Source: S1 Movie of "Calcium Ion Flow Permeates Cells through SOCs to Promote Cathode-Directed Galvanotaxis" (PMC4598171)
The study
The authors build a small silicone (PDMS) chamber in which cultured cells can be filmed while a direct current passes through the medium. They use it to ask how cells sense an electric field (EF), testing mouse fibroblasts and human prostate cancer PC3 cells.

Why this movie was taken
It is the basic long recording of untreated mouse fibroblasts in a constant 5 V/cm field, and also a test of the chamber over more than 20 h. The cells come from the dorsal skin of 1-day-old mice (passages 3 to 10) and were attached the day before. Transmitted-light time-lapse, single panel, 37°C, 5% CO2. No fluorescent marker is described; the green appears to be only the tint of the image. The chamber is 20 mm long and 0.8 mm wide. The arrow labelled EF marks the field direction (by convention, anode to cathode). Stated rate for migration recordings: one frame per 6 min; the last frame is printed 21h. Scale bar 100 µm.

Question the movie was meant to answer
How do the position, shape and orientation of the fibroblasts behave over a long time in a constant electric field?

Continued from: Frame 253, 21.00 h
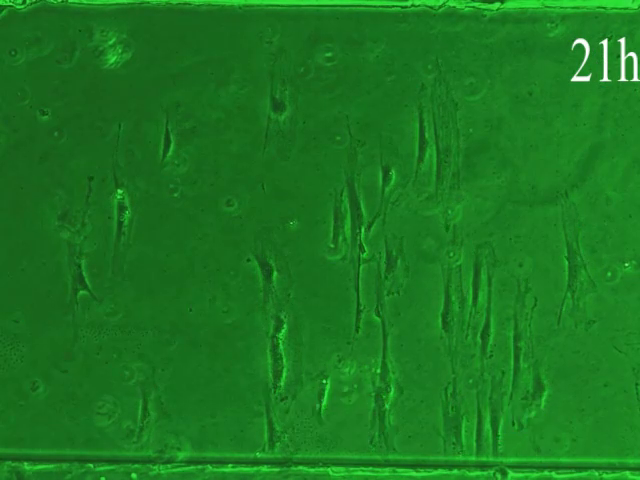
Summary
These fibroblasts move by adhering through integrins, protruding with actin and contracting with actomyosin; the field appears to bias where each occurs. At 0 h they had no common axis. Within about 1.25 h many had withdrawn their field-facing processes; alignment across the field was about halfway complete by 1.7 h, clear by 3 h, and still improving until about 8–10 h. Migration toward the presumed cathode became clear between about 3 and 5.5 h. From then on most cells travelled sideways, typically with a smooth anodal edge as the rear and a ruffled or granular cathodal edge as the front. Pace differed widely: between about 8 and 21 h the upper anodal spindle covered about 55 µm, the long cell near the lower wall about 245 µm. Travel also slowed, from a median of about 10 µm/h before 8 h to about 5 µm/h after 14 h. Individual cells still tilted, rounded up, caught on old adhesions and rebuilt their axis, so alignment was actively maintained. Central contacts lasted for hours, then partly separated by 19 h. Both responses persisted to 21 h, migration more weakly. The molecular steps are inferred, since nothing was labelled.

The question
The movie answers this clearly as a description, but only partly as to cause. Fibroblasts change from mixed spindles and polygons into mostly narrow cells lying perpendicular to the field, and they keep that orientation while their positions shift slowly and unevenly along the arrow, past debris that does not move. The walls run parallel to the field, so guidance along them would not produce this axis. Without field-free or reversed-field recordings of untreated cells, however, flow, substrate differences and spontaneous migration are not excluded, and cathodal direction rests on the arrow convention. Mouse 3T3 fibroblasts at 5.5 V/cm behave alike: they lie across the field and move toward the cathode with broad cathode-facing lamellipodia (PMC3608730).

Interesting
1. Polarity lies across the cell's short axis: the long flank leads. Alignment and migration may be separate responses, since some aligned cells barely moved and a broad oblique one moved fastest. I am confident of the sideways travel, less so of the separation: in 3T3 cells orientation and directedness rose together, each with a time constant near 40 min (PMC3608730). In the study's companion recording with the ROCK inhibitor Y27632, fibroblasts still turned across the field, so ROCK-driven contraction may not be essential for alignment. Test: reverse the field while imaging Rac and myosin activity, with each inhibited in turn.

2. Pace differs persistently between cells. The long cell crossed stippled substrate, cleared it and carried granules along its front at about 18 µm/h on average. Yet the fastest cell ran along the bare lower wall at about 50 µm/h between 3 and 10 h, so particles are not needed for speed. Clearing is fairly certain, an effect on speed is not. Test: pattern fluorescent particles, with focal adhesion imaging and controls with and without a wall.

3. One tail tip stayed pinned for about five hours while its cell lengthened and tilted, then the tail gave way within a single six-minute step, leaving a speck at the anchor. Stored tension may tear the process rather than break its adhesion. The sudden loss is clear, its trigger unknown. Test: traction force microscopy with calcium, paxillin and membrane reporters, plus calpain or myosin inhibition.

